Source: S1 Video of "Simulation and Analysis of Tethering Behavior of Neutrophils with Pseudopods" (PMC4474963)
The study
The authors build a computer model of a neutrophil carrying a pseudopod (a stiff cell extension) in shear flow near a wall, with P-selectin on the wall binding PSGL-1 on the cell, and compare its motion qualitatively with neutrophils filmed in living mice.

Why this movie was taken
It is the in vivo side of that comparison. Intravital fluorescence imaging (spinning disk confocal, intensified CCD camera) of an intact, blood-perfused cremaster muscle venule in an anaesthetised mouse; the methods describe unstimulated venules 30–60 µm in diameter. Neutrophils are labelled by intravenous anti-Ly6G antibody coupled to Alexa 488, shown in greyscale (bright = label). The endothelium is not described as labelled. Single panel. The caption gives seven frames per second, the methods 10 per second; which applies to real time is unsure. No clock or scale bar is visible in the first and last frames, and the flow direction is not stated.

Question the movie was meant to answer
How do labelled neutrophils move and interact with the venule wall, and what shapes do they take while doing so?

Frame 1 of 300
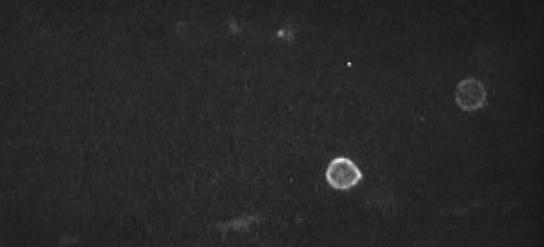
Neutrophils are travelling through a living, blood-perfused venule, where blood drag pushes them downstream and brief bonds to the wall hold them back. In venules generally, P-selectin on the endothelium catches PSGL-1 on the tips of neutrophil microvilli; bonds form at the front of the contact and break at the rear, so the cell rolls slowly instead of being swept away. Even without an added stimulus, surgical exposure of the cremaster is known to bring P-selectin to the endothelial surface. The movie asks how cells move under these forces, and whether a protruding pseudopod changes their contact with the wall.

Anti-Ly6G marks a surface protein, so each neutrophil appears as a labelled rim around a dimmer interior; the endothelium, red cells and plasma are unseen. Two neutrophils are clear. One is nearly round and faint, as expected of a passive cell under cortical tension, perhaps lying partly out of focus or carrying less label. The other is brighter and drawn to a blunt point on one side, which may be a small pseudopod or membrane pulled out by a tether. Their crisp outlines suggest slow movement, probably near the wall, but one frame cannot separate rolling from firm adhesion.

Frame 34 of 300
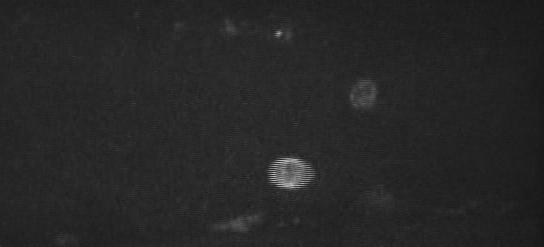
The bright neutrophil stays held at the wall for roughly half the interval, creeps, then lurches downstream. Passing cells show the direction of flow, so its point faces upstream, where a loaded rear attachment would pull. While the cell barely moves the point persists; as it starts to creep the point blunts. The cell then looks nearly round until a corner reappears on its upstream, near-wall side, just before a jump of about 0.8 diameters. This favours membrane drawn out by a few rear bonds, probably PSGL-1 on P-selectin, that recoiled as they broke. A pseudopod turning in and out of focus would look similar. Its present widened, striped outline is motion during the exposure, not deformation.

Two fainter neutrophils, one of them the round cell seen at the start, meanwhile slow to about 0.1–0.5 diameters per frame side by side. They then lurch one after the other at one to two diameters per frame, blurring as they go, so their holds were brief. One carries a bright, pointed extension across the flow. Drag on a rear bond would pull membrane upstream, so a pseudopod is likelier, and it did not keep the cell from breaking free. The faint cell now visible is a later arrival, rolling at about a third of a diameter per frame.

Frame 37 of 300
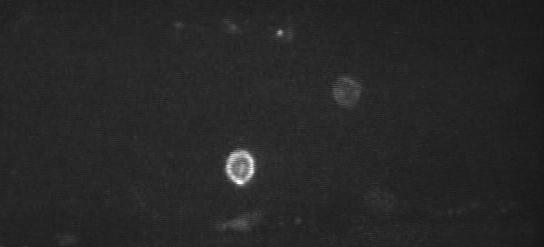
The bright neutrophil is being braked after its lurch, probably as new PSGL-1 bonds to P-selectin form faster than the old ones break. Its steps shrink from nearly one diameter to under half, then about a third, and its rim sharpens as it slows. It is still moving, so this is recapture into slower rolling, not arrest. The fainter neutrophil keeps a fairly steady pace of about a fifth of a diameter per frame, so a general drop in blood flow is unlikely to be the cause.

As it slows, the bright cell appears longer across the flow than along it, with a blunt, strongly labelled tip on one side. Drag on a rear bond would pull membrane upstream, not sideways, so this tip fits a small pseudopod turned into view better than a tether. That weakens my earlier preference for recoiling membrane, although a stiff protrusion and rear bonds could coexist. The wall contact itself remains unseen.

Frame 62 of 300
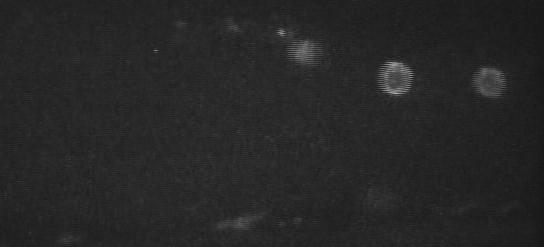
The bright neutrophil's recapture is temporary: its bonds slow it to about a tenth of a diameter per frame, then fail, and it leaves downstream at one to two diameters per frame. Just before release, its strongly labelled tip shifts from the side toward the upstream edge. Pure rolling would leave a side-facing tip on the rotation axis, so an off-centre attachment probably turned the cell until that bond trailed; such pivoting onto an off-centre tether is described for neutrophils on P-selectin in flow chambers (PMC4928115). This partly restores the rear-bond reading, but a pinned pseudopod would fit too.

The fainter neutrophil, if it is the same one followed onward, dims and jumps at nearly two diameters per frame while the bright cell is still held, slows to about 0.6, then jumps again, perhaps after lifting from the wall.

Two round neutrophils without visible pseudopods then enter along nearly the same path at about 0.2 diameters per frame, consistent with rolling. The leader speeds up to about 0.7 while its follower stays at 0.2–0.3, and their gap widens, pointing to each cell's own bond turnover rather than a flow surge. A third passes at about a diameter per frame.

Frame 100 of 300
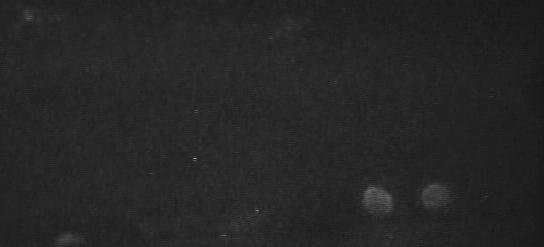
The venule wall is holding one neutrophil still while others roll past and break free. The two rim-labelled rollers slow to about 0.1–0.2 diameters per frame. Then the leader lurches nearly four diameters in one frame and two in each of the next two, before slowing briefly to about 0.4. The follower, after a single jump of about one diameter, rolls at about 0.2 and then leaves in the same lane as a broad streak, moving about two diameters per frame. Its rim is round and crisp beforehand, so release needs no visible pseudopod; probably the last PSGL-1 bonds broke before new ones formed.

A faint, defocused neutrophil meanwhile advances at about a third of a diameter per frame, probably rolling at another depth.

A neutrophil now becomes clearer exactly where a dim patch had stayed fixed throughout. The focus has shifted, so this is not a new arrest but a cell that was already held. Such immobility suggests firm adhesion, which in cremaster venules uses integrins such as LFA-1 and Mac-1 (PMC6699825), though a cell outside the vessel cannot be excluded. It is oval, slightly angular. Its upstream neighbour is not held: it has just rolled in, braking from about a diameter per frame to 0.4.

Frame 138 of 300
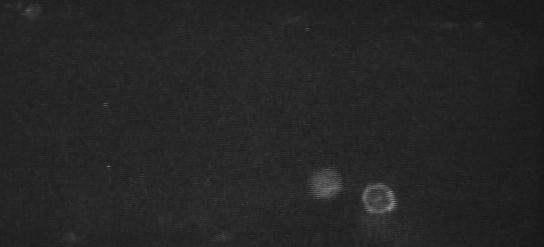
One neutrophil stays firmly held at a fixed site while others roll past it. A focus shift now sharpens its rim, and it can be followed in place without a break as bright rollers crowd against it, so it is the same oval cell. Its bright, blunt point faces upstream for most of the interval without advancing, as expected of a loaded rear attachment; a small pseudopod anchored there would look similar. The point is less sharp by the end, yet the cell has not moved, so blunting need not mean release.

Its upstream neighbour rolls in at about a fifth of a diameter per frame. A follower arrives at about half, slows to a fifth and overtakes it as both veer around the held cell. Downstream, they change speed independently: one jumps ahead at over a diameter per frame while the other creeps, probably through separate bond turnover. Another arrival enters fast, brakes to about a quarter before reaching the held cell, slows to 0.1–0.2 as it skirts it, then speeds up. Drag near that obstacle, brief cell–cell contact or new selectin bonds could add to the braking; overlapping outlines do not prove contact.

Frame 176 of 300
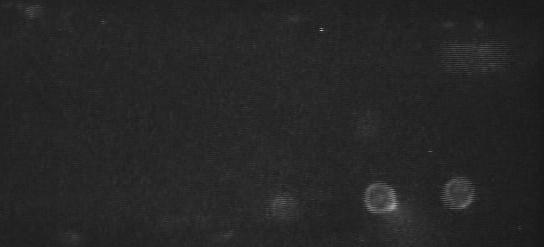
The held neutrophil resists blood drag throughout, while its neighbours' bonds strengthen and fail independently. Its blunt, strongly labelled upstream point sharpens again, then rounds somewhat, without the cell advancing. A lasting rear attachment or small anchored pseudopod therefore seems likelier than one brief tether, though rocking or small focus changes could alter its outline.

Downstream, the earlier roller slows from about a third to a tenth of a diameter per frame, and a follower overtakes it in the adjacent lane. The slowed cell then probably breaks free, repassing the follower at over a diameter per frame on average. The follower meanwhile keeps to about a quarter. Such reversals between near neighbours fit local PSGL-1 bond turnover better than changing flow, if the lanes identify the cells correctly.

A defocused neutrophil out from the side wall rolls at 0.2–0.3 diameters per frame, briefly at 0.45, then brakes to about a tenth, so its bonds at another depth are strengthening. Across the venule, a cell rolling at about 0.2–0.3 suddenly lurches, blurring into a streak. A crisp, round newcomer upstream of the held cell is rolling in, having braked from over a diameter per frame to a quarter.

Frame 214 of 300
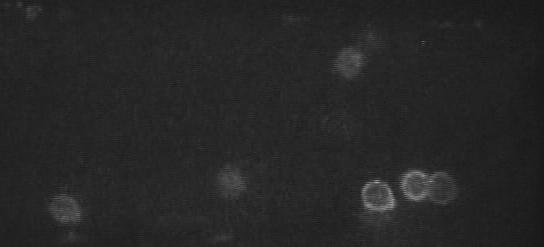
A second neutrophil all but arrests while the first stays anchored. The defocused roller out from the side wall, already braking, falls to about 0.015 diameters per frame and then stops. It came in with the flow, so it is inside the vessel; its selectin bonds have probably been joined by integrin bonds, which no label reports here. The first held cell's labelled point keeps facing upstream, sharpening to a small nub and then blunting, while the cell stays in place. Whether the nub is loaded membrane or a small pseudopod remains unresolved, as a dim neighbour creeping along that side overlaps it.

The round newcomer slows from about 0.3 diameters per frame to under a tenth as it skirts the held cell, then recovers to about 0.3. This repeats the earlier slowdown there, favouring a local obstacle effect, brief contact or new bonds. If followed correctly, it then dims and stalls, while the roller ahead goes on at about 0.2 and then 0.5, so its own PSGL-1 bonds probably strengthened again.

Across the venule, three neutrophils alternate between steps of 0.2–0.7 diameters per frame and jumps of up to about two. A later one creeps at about 0.15, runs at about 0.6, then slows again. Two more now overlap upstream of the held cell; their differing focus suggests different depths, so contact is uncertain.

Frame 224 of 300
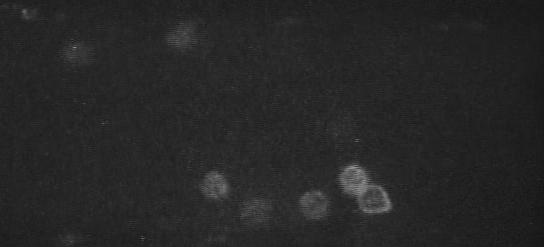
A neutrophil rolling into the held cell is braked and steered around it. It falls from about a third of a diameter per frame to under a tenth against the held cell's upstream flank, shifts toward the vessel's centre, then recovers to about a quarter. As a third such slowdown, this makes the held cell a likely obstacle. The held cell looks flatter beside the passer, hinting at contact, though the passer's rim fades into a disc, so overlap at different depths could mimic it.

The held cell's anchorage survives: its upstream point is sharp again, and it barely moves. The dim follower takes the other side and disappears, fate unclear, while two other rollers emerge downstream.

The stalled neutrophil creeps, then starts moving again, probably as its PSGL-1 bonds give way. Across the venule, one neutrophil accelerates past another that slows from about a diameter to under half per frame, which local bond turnover explains better than changing flow.

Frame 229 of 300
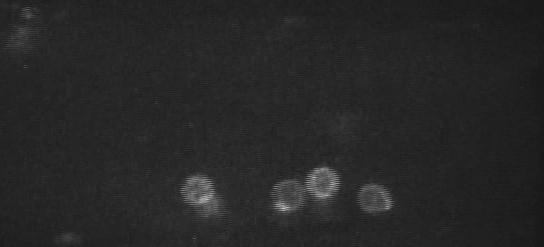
A rolling neutrophil turns as it advances, carrying a labelled protrusion from its leading edge toward its flank. This is the cell ahead of the passer. A bright nub appears on its downstream rim within about two frames, then swings toward the nearer side of the venule. Rear drag could not pull out a leading tip, so a small pseudopod is likelier than a tether. It probably came into view rather than grew: the cell is turning, the focus is shifting at the same time (the held cell's rim fills in), and actin-driven growth usually takes seconds. The turn matches rolling against a nearby side wall, which would bring the tip toward adhesive contact, though that wall is unseen. The cell stays slow, at about 0.15 diameters per frame, then reaches a quarter.

The passer's recovery was temporary: it slows again to about a tenth while its outline meets the held cell's, then reaches 0.3–0.4 once clear, strengthening the contact reading. The held cell stays anchored.

Across the venule, one neutrophil accelerates from a quarter to nearly two diameters per frame while its neighbour keeps about 0.6, suggesting local bond loss.

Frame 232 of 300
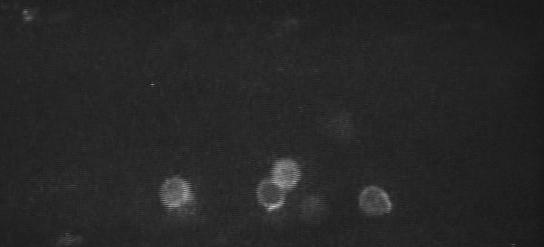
The rolling neutrophil keeps turning as it advances, so its labelled protrusion swings from the downstream edge past the nearer-side flank and slightly upstream. The cell moves about 0.15–0.2 diameters per frame, while the tip travels only about half as far, as expected if the near-wall side lags during rolling with some slip. The protrusion now looks more like a crescent. It may be flattening against the unseen wall or partly turning out of focus; shape alone does not show adhesion.

The passer speeds up from about a quarter to 0.4–0.5 diameters per frame, shifts toward the vessel's centre and overtakes this neutrophil. Its rim fills into a disc as their outlines overlap, so it is probably moving over or under its neighbour at another depth. A bump from the slower cell could have deflected it, though contact is not shown.

As the passer leaves, it uncovers a dim neutrophil creeping at about 0.1 diameters per frame, perhaps the follower that had seemed to disappear. The held cell stays anchored.

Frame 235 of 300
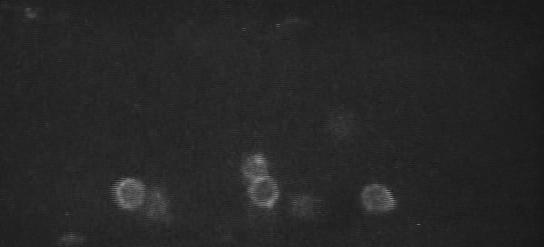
The rolling neutrophil nearly stalls as its protrusion comes round to the rear, consistent with that tip holding it to the wall. The cell slows from nearly 0.2 to under 0.05 diameters per frame. Its body advances about a quarter diameter in all, while the tip barely moves and ends on the near-wall, upstream side. Bonds on the pseudopod, perhaps PSGL-1 to P-selectin, would let drag turn the body until the tip trailed. The earlier crescent is a pointed nub again, so it was not lasting flattening.

The passer also brakes, from about 0.5 to under 0.25 diameters per frame, just as the two outlines press together. Mutual contact could therefore slow both cells, although overlap at different depths remains possible. The passer narrows and shows a bright spot on its far edge, perhaps its own protrusion or a focus change.

Further downstream, a round neutrophil accelerates from about 0.2 to 0.9, leaving a dim companion behind, so flow has not dropped generally. The held cell stays anchored.

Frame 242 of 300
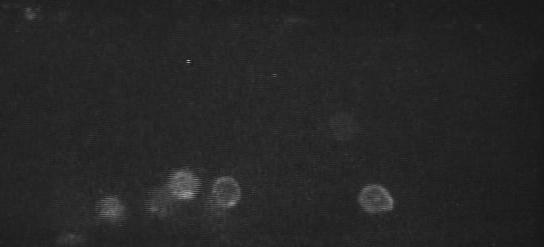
The near-stalled neutrophil starts rolling again, and its passer breaks free. The cell resumes at about 0.2 diameters per frame while its nub continues round to the upstream edge, then fades to a bright rim patch. From first sight downstream, the nub has turned about 150 degrees while the body advanced under two diameters, close to rolling against the side wall with some slip. The pseudopod therefore did not hold the cell lastingly, though it may only have turned out of view.

The two cells advance with outlines overlapping, and the pair slows briefly to under a tenth. The passer then reaches about a diameter per frame, swinging around its neighbour's downstream side toward the near wall. Already slightly ahead, it was not simply blocked; neutrophil–neutrophil bonds (in flow chambers, L-selectin on PSGL-1, PMC5437312) or its own wall bonds could have held it. It blurs just before release, suggesting a change in depth. The neighbour does not lurch when released, so its own wall bonds probably govern its pace.

A dim neutrophil probably slips beneath or above the pair without deflecting, then slows from about one to half a diameter per frame. The round downstream cell leaves at over a diameter per frame while its dim companion rolls at about 0.2. The held cell stays anchored.

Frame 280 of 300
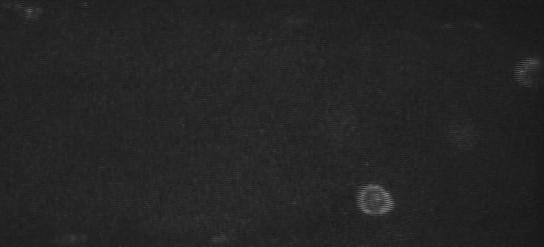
The held neutrophil keeps its anchorage after its moving neighbours have gone, so passing cells are not what holds it. Its upstream point stays visible through most of the interval, blunting and sharpening until the cell looks rounder, while the cell slides by only about a tenth of a diameter. Two focus swings blur its rim and brighten the second halted cell, so part of the blunting is optical. With its lane now empty, overlap with a neighbour cannot explain the point, which favours a loaded rear attachment or a small anchored pseudopod. The second halted cell also stays put, so two neutrophils at different depths resist the same flow.

The downstream group clears within about 15 frames, including the neutrophil that carried the protrusion. Its earlier near-stall therefore did not become lasting adhesion. The cells blur as they leave, so I cannot follow each one or see how its bonds failed.

Across the venule, what is probably one neutrophil alternates holds and lurches: after jumps of more than one and up to about 2.5 diameters per frame it slows to about 0.4, jumps again, creeps at 0.1–0.4 for several frames, then leaves at one to two. Its outline is round and crisp during the slowest phase, so temporary PSGL-1 capture needs no visible pseudopod. A faint roller and another neutrophil enter by the end, so blood still flows; the near lane has probably just run out of arriving rollers.

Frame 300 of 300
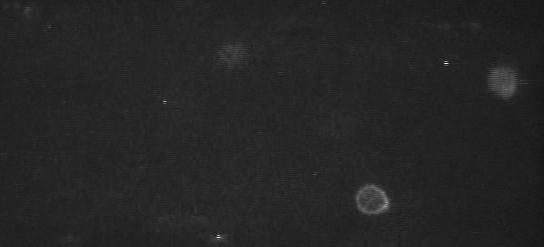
One neutrophil repeatedly loses and regains its hold on the wall while the anchored cell never lets go. The cell entering across the venule slows from about a third to an eighth of a diameter per frame, speeds up to about one, slows to 0.1–0.3, then reaches about one again. Its rim fades to a dim disc as it goes, so it is also changing depth. Meanwhile a defocused neutrophil in mid-venule keeps to about a quarter to a third, which favours the first cell's own turnover of PSGL-1 bonds, perhaps with drift off the wall, over changing flow. That defocused roller then crosses the site of the second halted cell and fades; a faint patch remains there at the end, so the halted cell has probably kept its hold.

A newcomer across the venule rolls at about 0.15 and looks longer across the flow than along it. Motion blur would stretch it the other way, so mild deformation or a protrusion out of focus is possible.

The held neutrophil shifts by no more than a tenth of a diameter, while its upstream point blunts and returns. That suggests slight rocking on a lasting anchorage. Whether the point is loaded membrane or a small pseudopod remains unresolved.

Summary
Neutrophils in this perfused venule moved under blood drag opposed by wall attachments. In venules generally, PSGL-1–P-selectin bonds form at the front of the contact and break at the rear, and exposing the cremaster itself induces P-selectin-dependent rolling (PMC3102115); no bond was imaged here. The movie's 300 frames last about 30 or 43 s, at 10 or 7 frames per second.

A bright, pointed neutrophil held, lurched downstream by frame 34 (about 3–5 s), was recaptured by frame 37, and left around frames 43–47. Others moved in stop–go fashion: roughly 0.1–0.5 diameters per frame, broken by lurches of one to four diameters. Neighbours lurched independently, which favours local bond turnover over flow changes; in flow chambers, each load-bearing tether that breaks lets a neutrophil jump forward (PMC4928115).

One neutrophil stayed anchored from start to end, seen first as a dim patch and sharply after the focus shifted (frames 96–111), shifting only about an eighth of a diameter. A second, out of focus, rolled in and slowed to near arrest (frames 158–178, 2–3 s), then stayed. Three rollers slowed beside the first (frames 100–224). Around frames 225–242, a roller turned its protrusion from front to rear, nearly stalled, then resumed; it had left by frame 280.

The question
The movie answers it partly. It shows neutrophils rolling unevenly, lurching, being recaptured, leaving, arresting and staying anchored. Most are nearly round; some have a blunt point, small nub, mild elongation or, once, a pointed extension across the flow (frames 1, 11, 37, 138, 214, 300).

Frames 225–237 best link shape to motion: the protrusion turns about 150 degrees as the cell advances under two diameters, and the cell nearly stalls for two frames (233–235) with the tip fixed on its near-wall, upstream side. Yet it then rolls on with the tip trailing, and round cells also slow (frames 257–261). A pseudopod is therefore neither necessary for braking nor shown to cause it. The wall and bonds are unseen, depth varies, and points could be pseudopods or bond-loaded membrane.

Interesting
1. A neutrophil went from rolling to near arrest without an added stimulus (frames 158–300). Integrin bonds may have taken over from selectins, as in inflamed cremaster venules (PMC6699825). I am confident that it braked and stayed, less of the mechanism, since it is out of focus. The anchored cell's upstream point also persisted, though part of its sharpening and blunting follows focus. Label the endothelium, image in depth, and block β2 integrins or P-selectin.

2. Three rollers slowed and veered beside the anchored cell, then recovered (frames 100–224). Arrested neutrophils may locally disturb flow or briefly bind passers. I am fairly confident of the slowing, less of contact. Map many tracks against distance from arrested cells, with fast volumetric imaging and L-selectin blockade.

3. Two neutrophils advanced as an overlapping pair before one swung free, without the other lurching (frames 232–242). L-selectin–PSGL-1 bonds between neutrophils, known from flow chambers (PMC5437312), might couple rollers, but separate wall bonds at different depths could mimic it. Confidence is low. Two-colour labelled neutrophils imaged in three dimensions, with and without PSGL-1 or L-selectin blockade, would test it.

